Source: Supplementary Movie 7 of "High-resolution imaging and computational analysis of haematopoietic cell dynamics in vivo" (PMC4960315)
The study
The authors film blood-forming cells in the skull (calvarium) bone marrow of living, anaesthetised mice by confocal microscopy, and use software to track single cells and measure their distance from marked regions of the marrow.

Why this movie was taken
It is one of the movies in which a region of the marrow is marked with an injected probe. The recipient mouse expresses dsRed from a ubiquitous promoter (red, a counterlabel for the surroundings). It received GFP+ lineage-negative (Lin-) haematopoietic progenitor cells from an Actin-GFP donor (green). The far-red probe OsteoSense marks the endosteal (inner bone) surface (white). Single merged panel; the clock at top right runs from 00:00:00.000 to 01:29:05.706 (hours:minutes:seconds) over 405 frames, about 13 s apart if evenly spaced. Scale arrows at lower left, 70 µm.

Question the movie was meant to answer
Where are the transplanted cells relative to the endosteal surface, and what, if anything, changes in their position over time?

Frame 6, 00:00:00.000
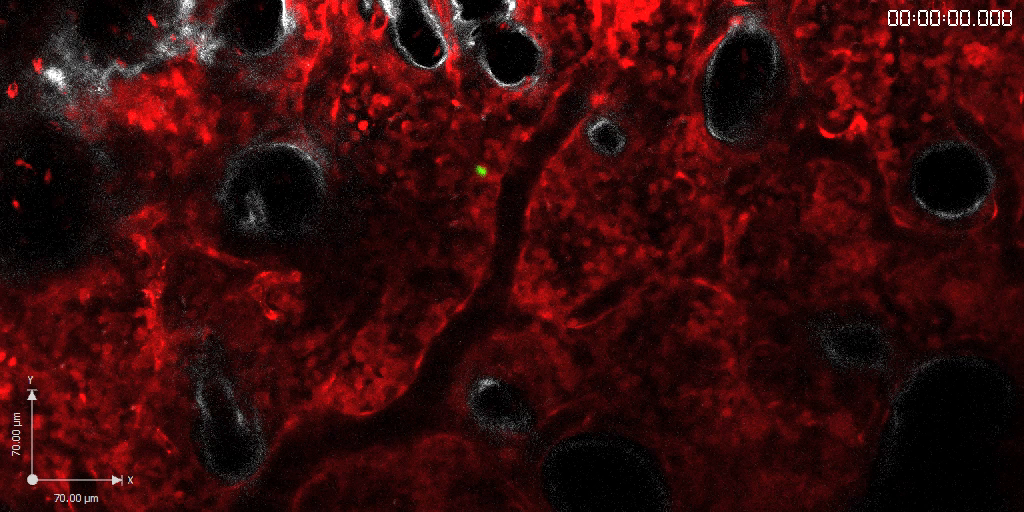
The calvarial marrow is a soft, blood-forming tissue packed between bone surfaces and threaded by thin-walled vessels. Host cells express dsRed and form the crowded background. The dark branching channel, about 23 µm wide beside the donor cell and broader along its trunk, is lined in places by brighter, flattened cells. It is probably a sinusoid or collecting venule: calvarial sinusoids measured elsewhere are about 14–28 µm wide, whereas arteries and arterioles are mostly narrower (PMC7156750).

OsteoSense binds exposed mineral, so it outlines the endosteum; the dark, rimmed profiles are most likely bone projections cut across. The large dark area at one edge contains scattered dsRed-positive cells, probably osteocytes in bone matrix. In the close-up, one rim is uneven and has a labelled patch within it, perhaps an oblique cut or a mineral-lined recess.

In other work, transplanted Lin- cells home through marrow vessels and enter the parenchyma, where endosteal and vascular cells supply retention and growth signals. The Lin- pool is mixed, mostly progenitors with few stem cells. The experiment asks whether such a cell holds its distance from bone or moves.

At the start, one compact GFP+ donor cell lies among host marrow cells, some 15–20 µm from the vessel lumen and 70 µm from the nearest marked bone in this plane. It is therefore closer to vessel than to endosteum, although bone above or below is unseen. One frame cannot show whether it is settled or migrating.

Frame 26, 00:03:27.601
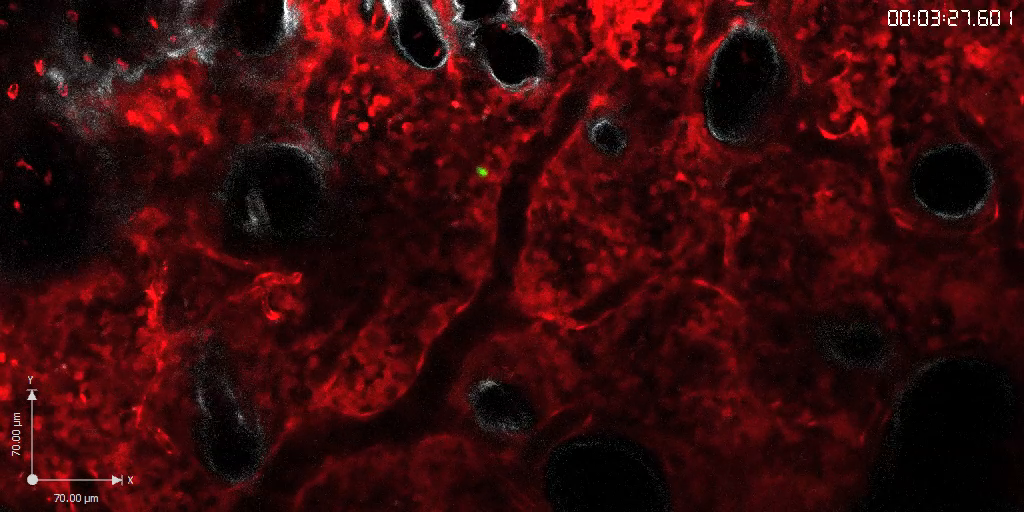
The donor cell holds its place in the marrow over these three and a half minutes. It stays compact and shifts by no more than about 1 µm relative to the vessel and the OsteoSense-marked rims, which is within the jitter of the tissue. Its distances of roughly 15 µm to the vessel and 70 µm to the nearest marked endosteum are therefore unchanged.

Blood flow would have carried a free cell out of view between frames, and a leukocyte crawling at several µm per minute, as seen in other tissues, would have covered 10 µm or more. Neither happened, so the cell is probably lodged among its neighbours, held by integrin adhesion and CXCL12 signalling or simply by crowding. A pause between bouts of movement remains possible, and the movie does not label these molecules.

The host vessel, marrow and bone surfaces also keep their layout, giving a stable reference for any later movement.

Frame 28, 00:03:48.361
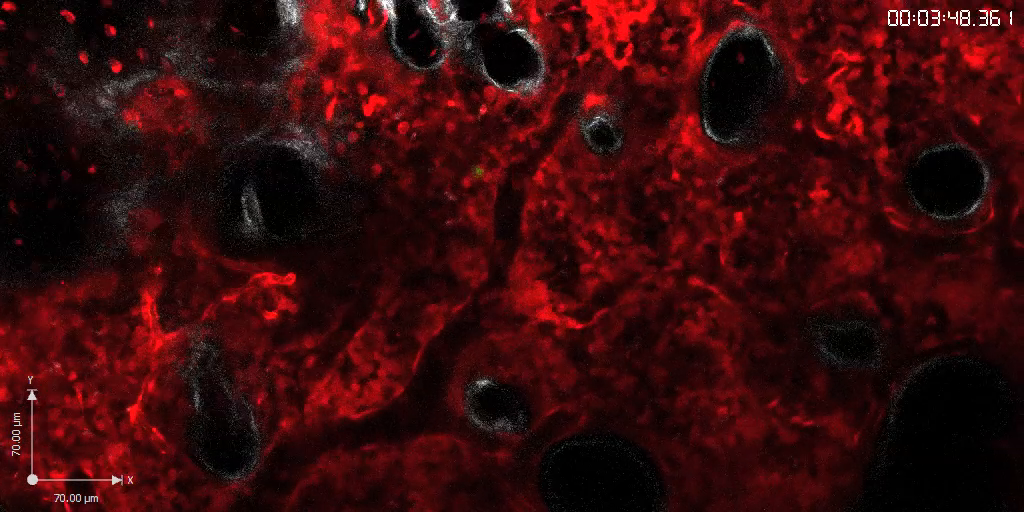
The marrow and the bone around it slide together relative to the optical section, so the plane now cuts the same tissue at a different depth. Mineral cannot remodel in 20 seconds, yet the OsteoSense-marked bone profiles change outline and other dsRed-positive cells come into view within the bone, fitting osteocytes at another level. Host marrow now covers the upper part of the vessel lumen, probably because the plane grazes its wall; sinusoids lack a continuous muscle coat, so constriction is unlikely.

The donor cell dims progressively, to about a third of its earlier brightness, but stays detectable. It shifts sideways by about 3 µm, as the nearby bone rims do, so it shows no clear migration of its own and remains about 70 µm from the nearest marked endosteum in plane. Its fading most likely means the section is leaving its centre, not GFP loss or death, although some movement in depth cannot be excluded. My earlier "stable reference" therefore applied only to that interval.

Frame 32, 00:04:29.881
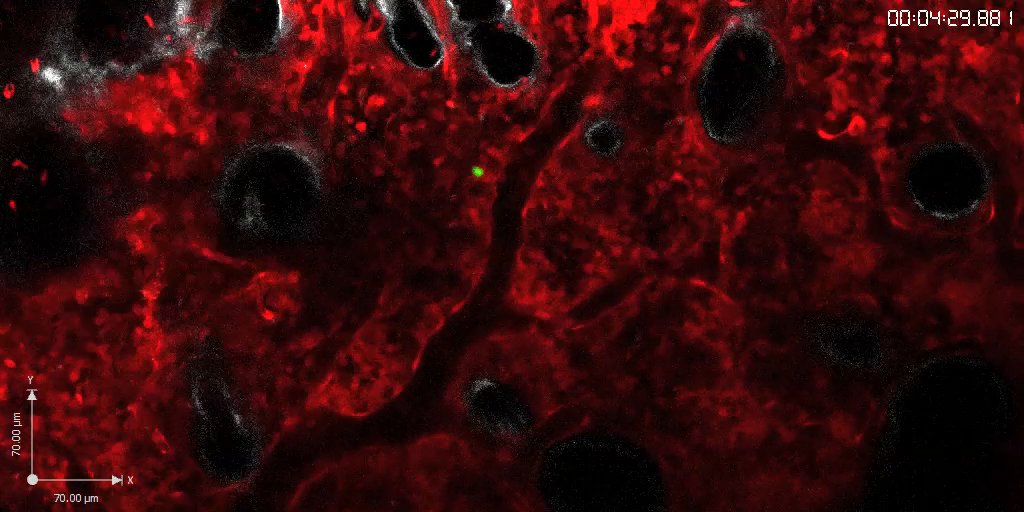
The marrow slides back relative to the optical section, and the donor cell returns to bright, compact GFP fluorescence in the same place beside the vessel. For 30 seconds little changes. Then within one roughly 10-second step, marrow replaces some of the bone and its hazy OsteoSense signal at the bony edge, several bone profiles change outline and the vessel lumen reopens. Such a sudden, tissue-wide change fits a slip or refocus in depth, not remodelling or vessel dilation.

The donor cell's recovery supports the earlier reading that its dimming was a focus effect: a cell losing GFP or dying would not recover this fast. It has moved about 1 µm or less in plane, remaining some 15–20 µm from the vessel and 70 µm from the nearest marked endosteum, so it is probably still lodged in the parenchyma. A side channel now visibly approaches the main vessel, probably a tributary sinusoid, suggesting that the cell sits within a branching vascular bed.

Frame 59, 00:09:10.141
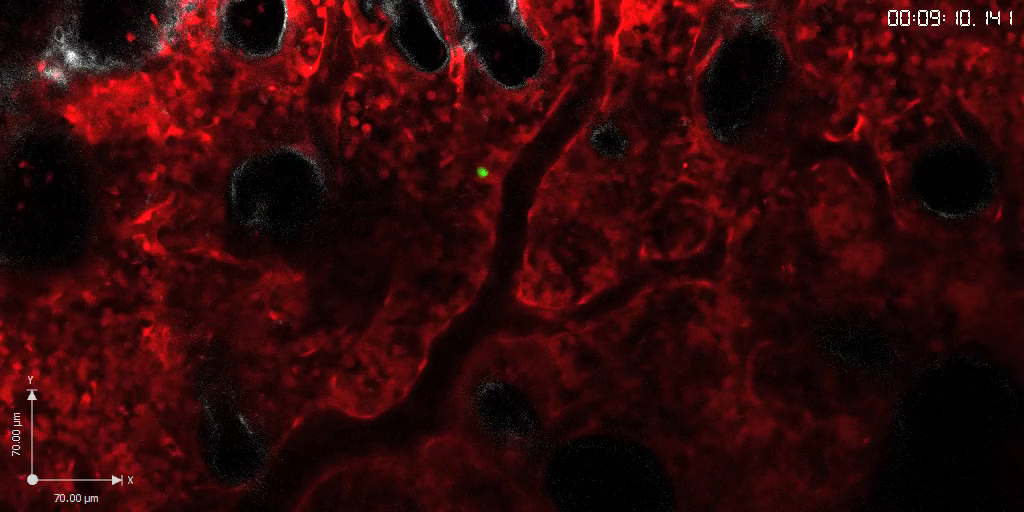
The donor cell stays lodged in the marrow while the tissue slowly shifts beneath the optical section. It remains bright and compact and moves about 4 µm sideways, but the bone profiles on both sides of it move by a similar amount in the same direction, so almost none of this is its own migration. It is still roughly 15 µm from the vessel and 70 µm from the nearest marked endosteum in plane. Nearly five minutes in one spot strengthens the case for retention, although adhesion and simple confinement still look alike.

The side channel now opens clearly into the main vessel, confirming it as a branch rather than merely approaching. Bright, thin dsRed-positive cells, probably endothelium, outline the junction. The branch comes into view gradually and most sharply at the end, as bone outlines and osteocyte-like cells also change, which fits a deeper or shallower cut through existing vessels, not new sprouting. Flow direction cannot be read here, so "tributary" remains a guess.

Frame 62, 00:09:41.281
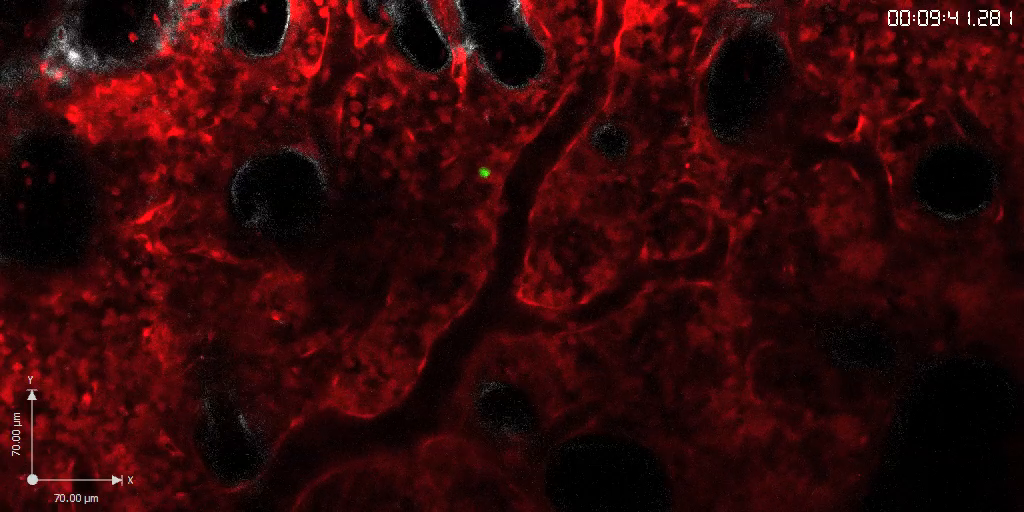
The donor cell stays lodged beside the vessel for another half minute. It remains compact and GFP-bright and shifts by only about 1–2 µm. The neighbouring bone profiles shift about as far in the same direction, so this is tissue drift, not migration. In plane it is still some 15 µm from the vessel and 70 µm from the nearest OsteoSense-marked endosteum. That adds little to the case for retention, since so short an interval could fall within a pause between moves.

The side branch's mouth becomes slightly more hidden by dsRed-positive host tissue, while its curved far end shows more clearly. One part fading as another sharpens fits a small tilt or change in depth of the cut, whereas the whole branch constricting would be less likely to do this. The elongated dsRed-positive cells between the bone profiles, probably stromal or endothelial, keep their shape and arrangement, so the host framework shows no remodelling.

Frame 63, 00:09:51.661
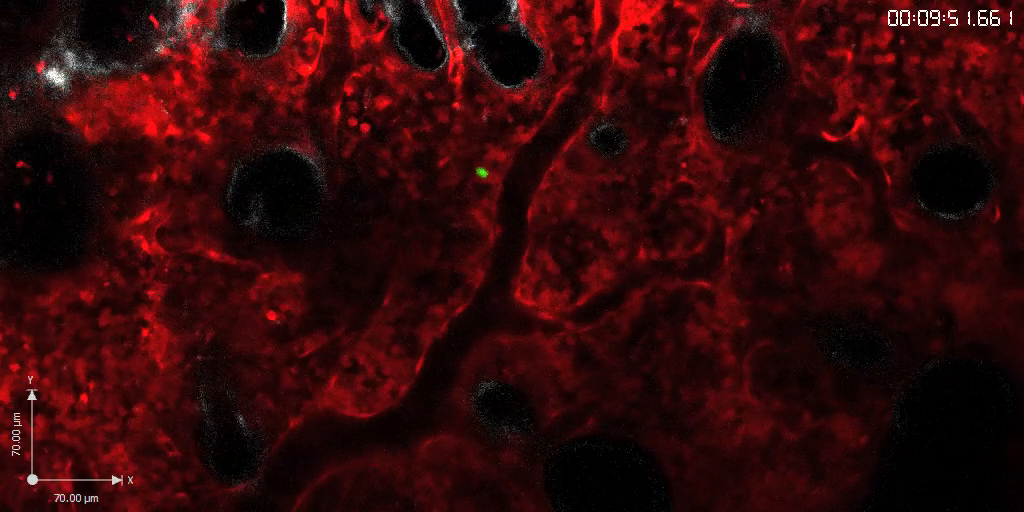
The marrow shifts relative to the optical section again within about 10 seconds, while the donor cell stays lodged beside the vessel. It remains bright and compact and moves about 2 µm in the same direction as the neighbouring bone profiles, so no migration of its own is evident. In plane it is still 15–20 µm from the vessel and about 70 µm from the nearest marked endosteum.

Between the two bone profiles on the far side of the donor cell, a smooth-edged dark pocket now appears, bounded by elongated dsRed-positive cells. It is probably a small sinusoid or its bend, which favours an endothelial over a stromal identity for those cells, although an unlabelled, rounded cell such as an adipocyte is possible. Different osteocyte-like cells appear in the adjacent bone, and dsRed-positive tissue further covers the side branch. Together these changes fit a new depth of cut, not vessel opening or constriction.

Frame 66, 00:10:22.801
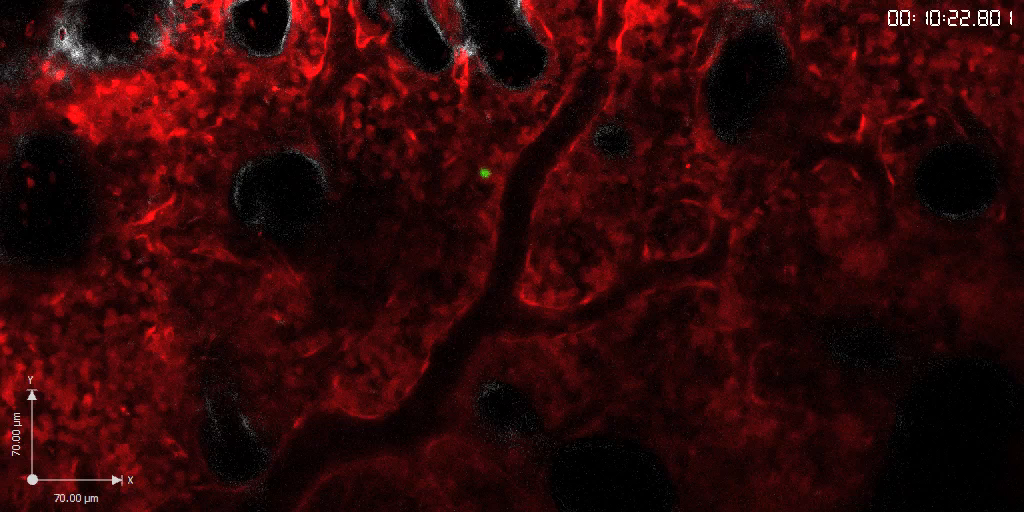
The donor cell stays lodged beside the vessel while the section drifts to a new depth in the marrow, gradually this time, over about 30 seconds. It moves roughly 2 µm and the neighbouring bone profiles about 4 µm in the same direction. That small mismatch is too close to tissue jitter to call migration. In plane it remains 15–20 µm from the vessel and about 70 µm from the nearest marked endosteum. Its slight dimming is probably another focus effect.

The side branch shows a continuous lumen again, lined by sharp dsRed-positive walls, probably endothelium. Meanwhile the dark pocket between the two bone profiles shrinks and fades, and a neighbouring cell resolves into a long, thin spindle. Opposite changes in two places fit a shifted cut rather than a vascular response. Because the pocket never joins a visible channel, my earlier leaning toward a sinusoid and endothelial cells was too strong; an adipocyte and stromal cells remain equally possible.

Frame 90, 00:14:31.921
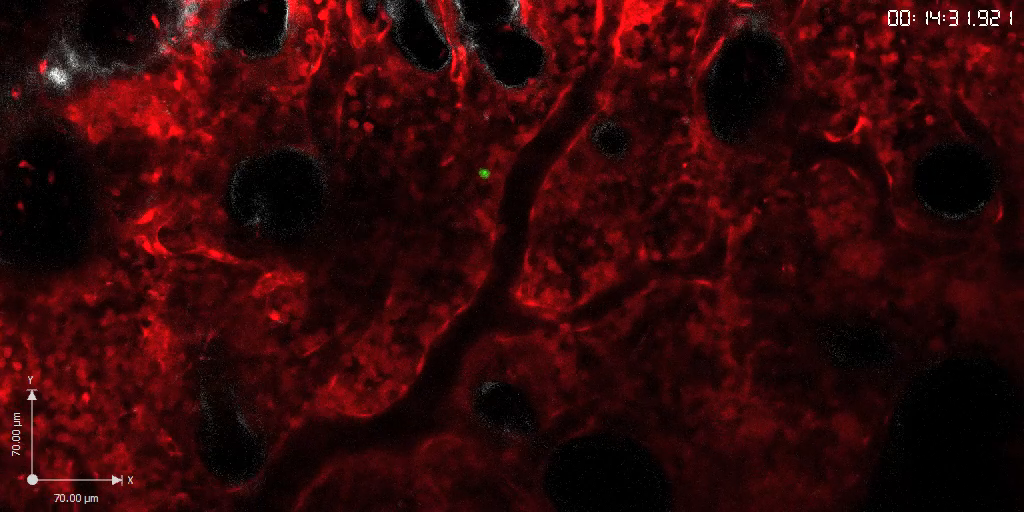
The donor cell remains lodged beside the vessel for another four minutes while the section returns towards a depth cut earlier. It keeps its compact form and net position within about 1 µm, and the nearby bone profiles shift by only 2–3 µm. In plane it is still roughly 15 µm from the vessel and 70 µm from the nearest marked endosteum. Holding one site for over 14 minutes makes a brief pause between migratory bouts less likely, though it does not identify what holds the cell.

The dark pocket between the two far bone profiles reopens gradually, then more clearly in the last 40 seconds, as dsRed-positive tissue again covers the side branch's mouth. This repeated opposite pairing points to fixed structures crossing the focal plane, not vessels opening and closing. The elongated cells bordering the pocket now line up into a longer, nearly continuous wall, shifting the balance modestly back towards endothelium around a small sinusoid, although stromal cells beside an adipocyte remain possible.

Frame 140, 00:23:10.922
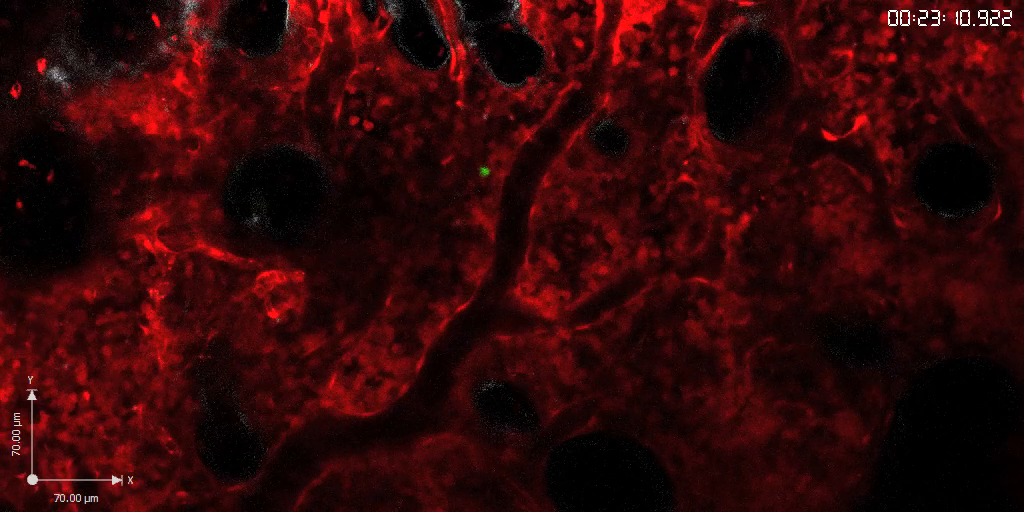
The donor cell keeps its site beside the vessel for almost nine more minutes, extending its residence to about 23 minutes. It stays GFP-bright with a net shift of only 1–2 µm, similar to the tissue jitter, and remains about 15–20 µm from the vessel and 70 µm from the nearest endosteum in plane. Small changes in its outline do not build into a sustained protrusion or displacement. Stable lodgement is now more likely than a short pause, although movement in depth is poorly constrained.

The marrow drifts back and forth across the focal plane. In the bone profile on the far side of the donor cell, the notch closes, reopens, then closes again around an OsteoSense-labelled patch that stays put. Mineral cannot remodel that way, so the bone probably has a shallow, marrow-filled recess entering at one depth. The neighbouring dark pocket narrows and widens in step, so it shows no independent vascular response, and its identity remains unresolved.

The OsteoSense signal has been fading since the start, and its clearly labelled area is now about a fifth of what it was, while host dsRed is nearly unchanged. Bone mineral would not vanish this fast, so the probe is most likely bleaching; the endosteum is increasingly read from the bone outlines.

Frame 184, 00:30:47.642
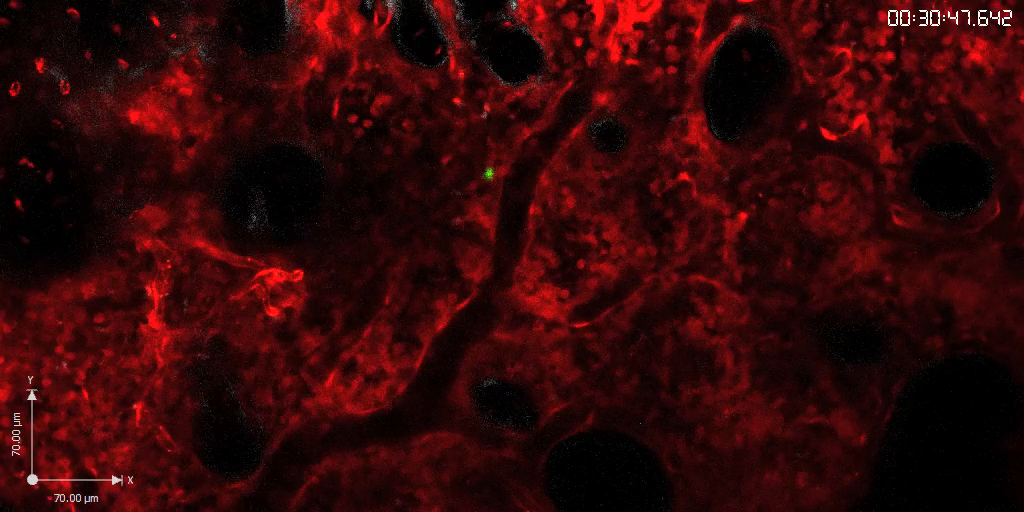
The donor cell makes its first measurable move relative to its surroundings, creeping about 5 µm toward the vessel. The shift begins at about 25 minutes and builds gradually to the end of this interval, at roughly 0.8 µm per minute, so its gap to the vessel lumen narrows from about 18 to 13 µm. The neighbouring bone profiles barely move, or shift 1–2 µm the other way. The cell stays compact, without a sustained leading protrusion, and remains about 70 µm from the nearest endosteum in plane.

The host marrow is cut at nearly the same depth during the first few minutes of this shift, and earlier, abrupt depth changes moved the cell's centre by little more than 1 µm beyond the bone. A small repositioning within a crowded site is therefore more likely than a new slice through an obliquely placed cell, though the slice may contribute. It is still far short of sustained migration.

Later in the interval the section drifts gradually: dsRed-positive tissue covers the side branch's mouth and another osteocyte-like cell appears in the bone. The OsteoSense haze at the bony edge thins, partly from this drift and partly from continued probe fading. The branched dsRed-positive cell or vessel near the notched bone sharpens without changing its overall layout, so remodelling is not evident.

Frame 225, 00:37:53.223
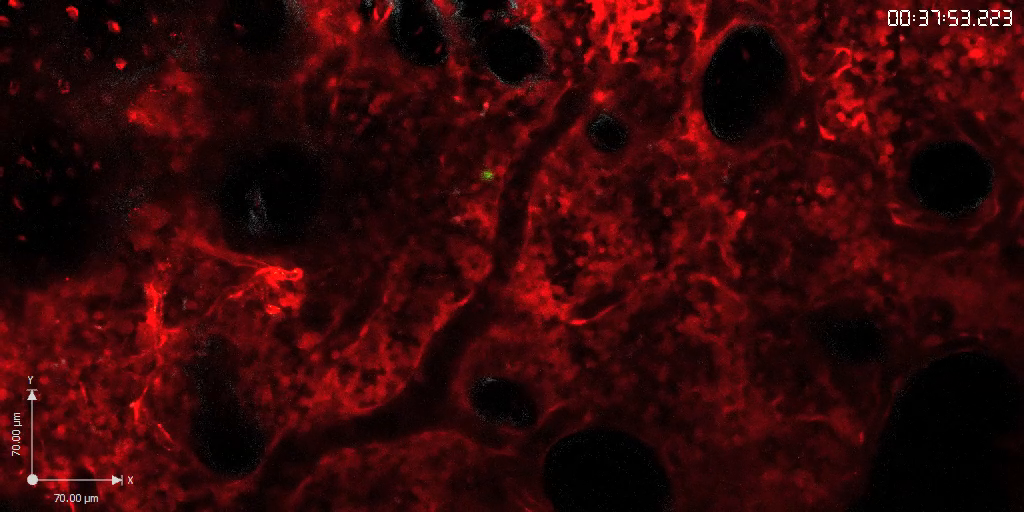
The donor cell keeps its site beside the vessel for another seven minutes, so the small step toward the vessel seen earlier does not grow into migration. It shifts by about 2 µm, close to the drift of several bone profiles, and remains roughly 70 µm from the nearest marked endosteum in plane. It stays compact and bright for most of this time, then dims and looks flatter in the last minute or so. Because osteocyte-like cells in the bone and gaps in the marrow also change, the section is probably leaving the cell's centre; movement in depth by the cell itself remains possible.

In the bone profile on the far side of the donor cell, the OsteoSense patch lengthens and a faint dsRed-positive core gradually appears within it. Mineral label around host-cell signal supports the earlier idea of a mineral-lined recess, although a canal or an osteocyte lacuna would look similar. The nearby branched dsRed-positive structure keeps its layout, so the host framework is probably not remodelling.

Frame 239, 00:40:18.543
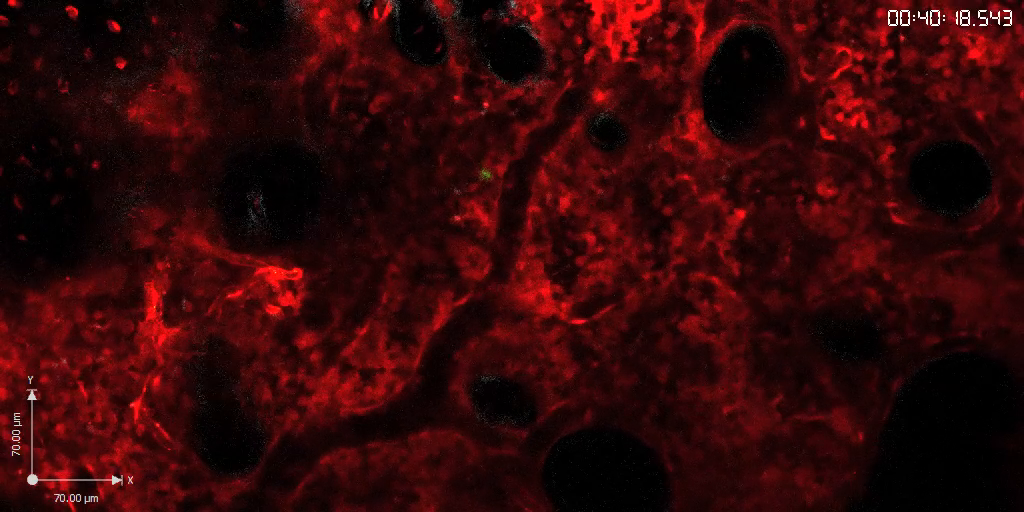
The donor cell keeps its site beside the vessel for another two and a half minutes, extending its residence to about 40 minutes. It shifts by only 1–2 µm, within the tissue jitter, and in plane stays about 15 µm from the vessel and 70–75 µm from the nearest endosteum. Its GFP signal flickers but keeps falling, to a little over half its brightness at the start of this interval, and its outline is too weak to read as a shape. The same fading reversed within seconds early in the movie, so the section is probably skimming the edge of the cell again. GFP loss or slight movement in depth by the cell is not excluded until it brightens.

Host tissue also drifts gradually in depth: marrow covers more of the vessel's upper lumen, while the far bone profile widens slightly. The dsRed-positive core within its OsteoSense patch persists, so it is probably a real host cell or soft-tissue recess rather than noise. The branched dsRed-positive structure beside it keeps its layout, showing no remodelling.

